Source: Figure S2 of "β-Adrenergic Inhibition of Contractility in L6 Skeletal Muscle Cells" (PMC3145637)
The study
The authors remove extracellular calcium from cultured cells, a treatment used in earlier work as a model of cell contraction, and test whether β-adrenoceptor signalling influences cell shape and attachment to the dish. Isoprenaline is a β-adrenoceptor agonist; EDTA is a calcium chelator.

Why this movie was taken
It is the drug-treated counterpart of a movie of cells in EDTA alone. Rat L6 muscle cells, on day seven of differentiation (myoblasts fuse into long multinucleated myotubes), were pre-treated with 1 µM isoprenaline for 30 min, then exposed to EDTA for 20 min with isoprenaline still present. Single greyscale panel, apparently transmitted light; no fluorescent marker is mentioned. Pictures were taken every 30 s. The file has 128 frames, about 56 of them distinct, so playback repeats images, and the exact real time of each frame is uncertain. No clock is printed; a scale bar is at bottom right, but its value is hard to read.

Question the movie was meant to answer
What happens to the shape and attachment of the cells during EDTA exposure when isoprenaline is present?

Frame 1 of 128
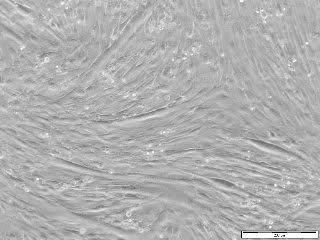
At the start the muscle culture is a confluent, firmly attached sheet. Long, flattened cells lie side by side in curving bundles that change direction between neighbouring regions, and I see no clear gaps between them. The broader, smooth bands with dark or bright edges are probably myotubes, formed by myoblast fusion, with thinner cells packed around them. Nuclei and sarcomeres cannot be made out, so fusion is inferred from shape and culture age. The low contrast fits thin, well-spread cells, and the scattered bright, refractile bodies are probably rounded or dying cells.

This spread shape is a balance of forces. Actomyosin pulls inward, while integrins hold the cells to the dish and cadherins hold them to each other. Both adhesion systems need divalent cations: cadherins need calcium, and integrins need magnesium or calcium, and EDTA binds both ions. Chelation should therefore weaken the anchors and let tension shorten and round the cells. Isoprenaline acts on β-adrenoceptors, mainly β2 in skeletal muscle, to raise cAMP. In other cells, cAMP can lower RhoA-driven contractility through PKA and strengthen integrin adhesion through Epac and Rap1. The movie tests whether thirty minutes of this signalling alters the response to EDTA; so far no retraction is visible.

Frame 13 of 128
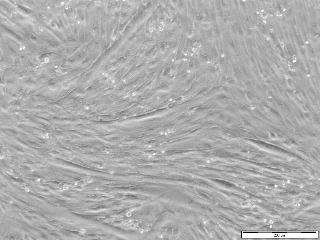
The muscle sheet is holding: its anchors still balance its internal tension. The myotube-like bands and the thinner cells between them keep their curvature and neighbours, no gap opens along their borders, and most of the sheet moves by less than a micrometre (taking the scale bar as 200 µm). Only the cells near the bend of the lower long band creep slightly along the bundle, by one or two micrometres. Some small refractile bodies shift or brighten early on. They are probably dead or loosely held cells or surface blebs, perhaps nudged when the solution was changed, so I would not read this as myotube detachment.

This interval probably covers only one to two and a half minutes. EDTA binds calcium in the medium almost at once, but how fast the cells respond depends on how quickly adhesions fail and tension acts; in HeLa cells EDTA removes adhesions slowly, and rounding needs ROCK-driven contraction (PMC10165398). In the companion movie with EDTA alone, however, L6 cells already part in the second picture and about 2% of the field is bare by the third. A normal lag alone therefore explains this sheet's calm poorly, if EDTA is present from the start here too. Less contraction or firmer attachment under isoprenaline fits, as does later EDTA addition.

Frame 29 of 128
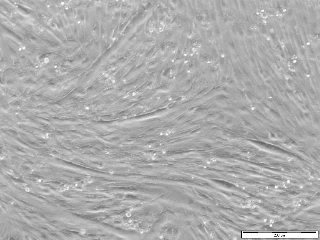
The muscle sheet still holds its attachment, so any loss of calcium so far has not tipped the balance from adhesion to contraction. The long myotube-like bands keep their ends, curvature and width, and no gaps open between them and the thinner cells alongside. What does change is the small refractile bodies. Granular patches among the bundles resolve into distinct bright bodies, and the sharply bright ones rise from about 40 to about 65. The cells beside them do not retract, so these are more likely loose or dying cells rounding up, or surface blebs, than the start of myotube retraction; a slow focus change may add to the effect.

Only 18 different pictures make up this movie; the rest are repeats. At 30 s each, about two minutes have passed, or nearly five if the pictures span the full 20-minute exposure. In the EDTA-only companion about 5% of the field is already bare at the matching picture. The contrast favours protection by isoprenaline, provided EDTA was added at the same point in both movies, which neither marks.

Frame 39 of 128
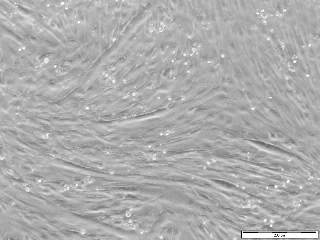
The muscle sheet as a whole has barely changed: its adhesions still carry its tension, with no sign of cells letting go. The myotube-like bands keep their tapered ends and their contacts with the thinner cells alongside, including where bundles of different orientation meet. Unequal pull at such a junction would probably open gaps early if contacts were weakening, yet none appear. A slow creep can be measured within the lower long bundle, where cells beyond one end and cells near its bend have approached each other by about 1% since the start. This is slight, but it suggests that tension is still acting inside an attached sheet. A few small refractile bodies brighten or shift slightly, which fits loosely held cells or blebs better than retraction.

The interval adds a single new picture, bringing the total to about two and a half minutes at 30 s each, or six if the pictures span the full exposure. At the matching point in the EDTA-only companion, cells have pulled away from nearly 8% of the field. Reduced pull or stronger attachment under isoprenaline therefore looks more plausible, although adhesions could weaken molecularly before a gap shows.

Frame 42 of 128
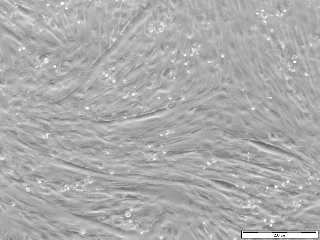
The muscle sheet again shows no release. The myotube-like bands keep their curvature and tapered ends, the thinner cells between them stay in contact, and no cell border opens. A few small refractile bodies shift, brighten or dim slightly. The cells of the lower long bundle continue their creep toward one another, by only one or two micrometres (taking the scale bar as 200 µm), so the local shortening remains far too small to part any neighbours.

This step covers one new picture, between half a minute and just over a minute, so it adds little to the case for isoprenaline protection. It does show that no abrupt, sheet-wide release has begun. If EDTA is already present, the remaining adhesions are still enough to resist actomyosin tension, but gradual loss of cadherin or integrin binding could be under way with little change in cell shape.

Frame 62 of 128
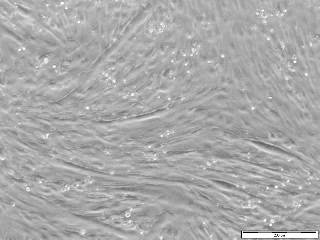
The muscle sheet remains attached and spread, so its adhesions are still resisting the cells' internal pull. The myotube-like bands keep their curvature and tapered ends, and the thinner cells stay packed against them without gaps, even where bundles of different orientation meet. Some fine cell borders around the central myotube look slightly crisper, and contrast across the sheet has risen by a few per cent. That could be a very small thickening of cell edges as tension rises, but a slight focus shift would look the same. The creep along the lower long bundle has slowed; its two parts are now about 2% closer than at the start.

This interval adds two pictures, bringing the total to about four minutes at 30 s each, or nine if the pictures span the full exposure. In the EDTA-only companion some 16% of the field is bare by the matching picture. Against that, a sheet with no gaps suggests that isoprenaline lowers contractility or strengthens attachment, perhaps through cAMP. The two movies show different fields, and neither marks when EDTA was added, so the comparison supports the drug effect without proving it.

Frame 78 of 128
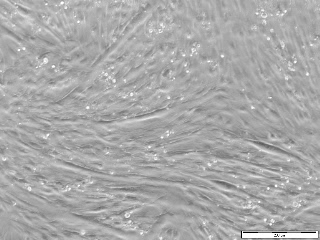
The muscle sheet opens no gaps, but its lower long bundle is now shortening faster while it stays attached. Cells beyond one end of the lower long band and cells near its bend move toward each other by about 6 µm in this interval (taking the scale bar as 200 µm), twice the earlier pace per picture, and are now over 3% closer than at the start. Near the bend, a short border that splays off the band begins to fold into a faint notch. Both changes fit actomyosin pulling on anchors that yield a little without failing. Elsewhere the myotube-like bands keep their curvature and tapered ends, and the thinner cells stay packed against them. Contrast across the sheet and the number of bright refractile bodies continue to creep up, which may be mild cell thickening and blebbing or a slow focus drift.

About five and a half minutes have passed at 30 s per picture, or thirteen if the pictures span the full exposure. The EDTA-only companion is about a quarter bare by now. Here, enough integrin attachment remains, or actomyosin pull is low enough, to keep the cells down, and isoprenaline-driven cAMP could do either. Cadherin contacts might already be weakened unseen, because cells anchored to the dish can stay side by side without them.

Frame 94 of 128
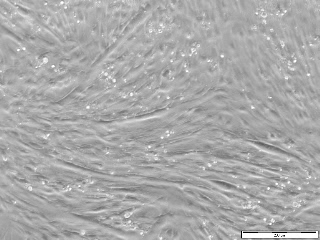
The muscle sheet as a whole still holds, while local shortening in the lower long bundle now distorts one contact. Where a short border splayed off the long band near its bend, that faint notch sharpens about midway through the interval into a small bright kink, which persists. The kink forms in the stretch where cells are being drawn along the band toward the bundle's middle. A thin neighbouring cell or process has therefore probably slipped or buckled there, thickening its edge, although a piece of debris on the border could look similar. The two parts of the bundle are now about 4% closer than at the start, yet no gap opens beside the band. The refractile bodies on these cells move with them.

About six and a half minutes have passed at 30 s per picture, or fifteen if the pictures span the full exposure. If EDTA is present, calcium loss may be weakening the least secure contacts while most integrin anchorage survives. With more than a quarter of the field bare in the EDTA-only companion by the matching picture, partial protection by isoprenaline fits best; late EDTA addition here remains possible.

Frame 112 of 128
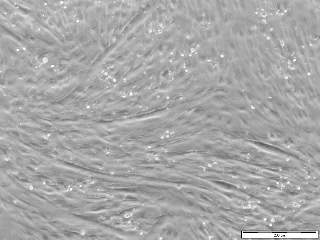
The muscle sheet stays anchored, and the local yielding I noted has not become a release. The kink on the border of the long lower myotube-like band becomes more compact and shifts several micrometres along the band, in the same direction as the cells around it. The bundle continues to shorten, its two parts now about 5% closer than at the start, but no gap opens. The kink therefore looks more like a fold or process carried by slowly contracting neighbours than a contact snapping back, although a loose particle on the border cannot be excluded. The tapered, thicker cells toward one side keep their ends, while small refractile bodies near them shift.

About seven and a half minutes have passed at 30 s per picture, or eighteen if the pictures span the full exposure. If EDTA was present for most of it, the integrin anchorage that remains is enough to resist actomyosin pull. Isoprenaline-driven cAMP could explain that, and the contrast with EDTA alone, where about a third of the field is bare by now, supports a drug effect without showing its mechanism.

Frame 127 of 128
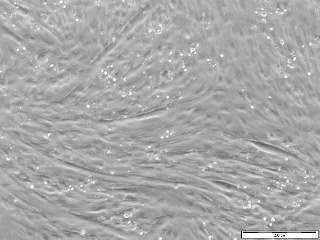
The muscle sheet stays attached and spread to the end of the recording, but it shifts once as a unit and one loose cell probably leaves it. Early in the interval, between two pictures, the cells of the upper half move together by two to four micrometres (taking the scale bar as 200 µm), while those around the lower centre hardly move. That is several times the usual step and could be tension redistributing through a joined layer, a knock to the dish or medium, or a longer pause between pictures. In the same step a bright, rounded body beside the upper oblique myotube-like band disappears and does not return; a faint, uneven patch remains. This fits a rounded or dying cell floating off, perhaps swept away by the same disturbance, though lysis is possible. The cells around it do not part.

The kink creeps a little further along the lower band, and the two parts of that bundle end about 6% closer than they began, still without a gap. The recording spans about eight and a half minutes at 30 s per picture, or 20 if it covers the full exposure. The cells contracted slightly but kept their anchorage with isoprenaline present, whereas over a third of the field ends bare with EDTA alone. That is consistent with cAMP lowering contractility or supporting integrin adhesion, but neither was measured.

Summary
The muscle sheet keeps its shape when adhesion balances pull: actomyosin tenses the cells, integrins hold them to the dish and cadherins join neighbours. EDTA should weaken both adhesions by binding divalent cations, while isoprenaline should raise cAMP, which in other cells can lower contractility and strengthen integrin attachment. In HeLa cells, rounding in EDTA needs ROCK, so lowering contractility alone could keep cells spread (PMC10165398). Here, long myotube-like bands and packed thin cells stayed anchored with no gaps throughout. The movie holds only 18 different pictures: about 8.5 minutes at the stated 30 s, or roughly 70 s apart if they cover the 20-minute exposure. Granular patches resolved into discrete refractile bodies, the sharply bright ones rising from about 40 to over 90 by three-quarters of the way through before levelling off; blebbing, rounding of loose cells or slow focus change could each contribute. The lower long bundle shortened by about 6%, more quickly in the second half, and a small kink formed on its band. Near the end the upper half of the sheet shifted by a few micrometres in one step, and one rounded body vanished.

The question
With isoprenaline present, cells keep their spread shape and attachment apart from slight, slow shortening, with no sheet-wide rounding or peeling. Frames 1, 29, 62, 94 and 127 show this, because the main bands and their neighbours remain in place and no bare dish appears. In the companion EDTA-only movie, cells already part in the second picture, and about 35% of the field is bare at the end. The movie answers the descriptive question clearly, and the comparison supports protection by isoprenaline. It is one field against another, however, neither movie marks EDTA's addition, and transmitted light cannot measure adhesion strength or tension. Replicates, matched timing and a β-blocker are needed to credit the receptor.

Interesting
First, the attached sheet still contracts locally. From frame 1 to 127 the cells beyond one end of the lower band and those near its bend creep toward each other, refractile bodies moving with them, while cells at upper left creep the opposite way to those at lower left. Isoprenaline may slow or soften contraction rather than abolish it, letting anchors yield without failing. I am confident of the movement, unsure of its cause. Traction-force microscopy with labelled actin, with and without blebbistatin, would test this.

Second, the kink develops where this bundle shortens: a border splayed off the band folds at frames 71–86 and is then carried along. It may be a thin neighbour slipping or buckling; I am moderately sure, because debris could look similar. Membrane and cadherin labels would decide.

Third, the body that vanished was already round at the start and grew brighter, then left in the same step as the shift (frame 115). A loosely held or dying cell may have been swept off by a disturbance; I am fairly sure of the loss, less of its identity. Viability dye and collecting floating cells would distinguish detachment from lysis.

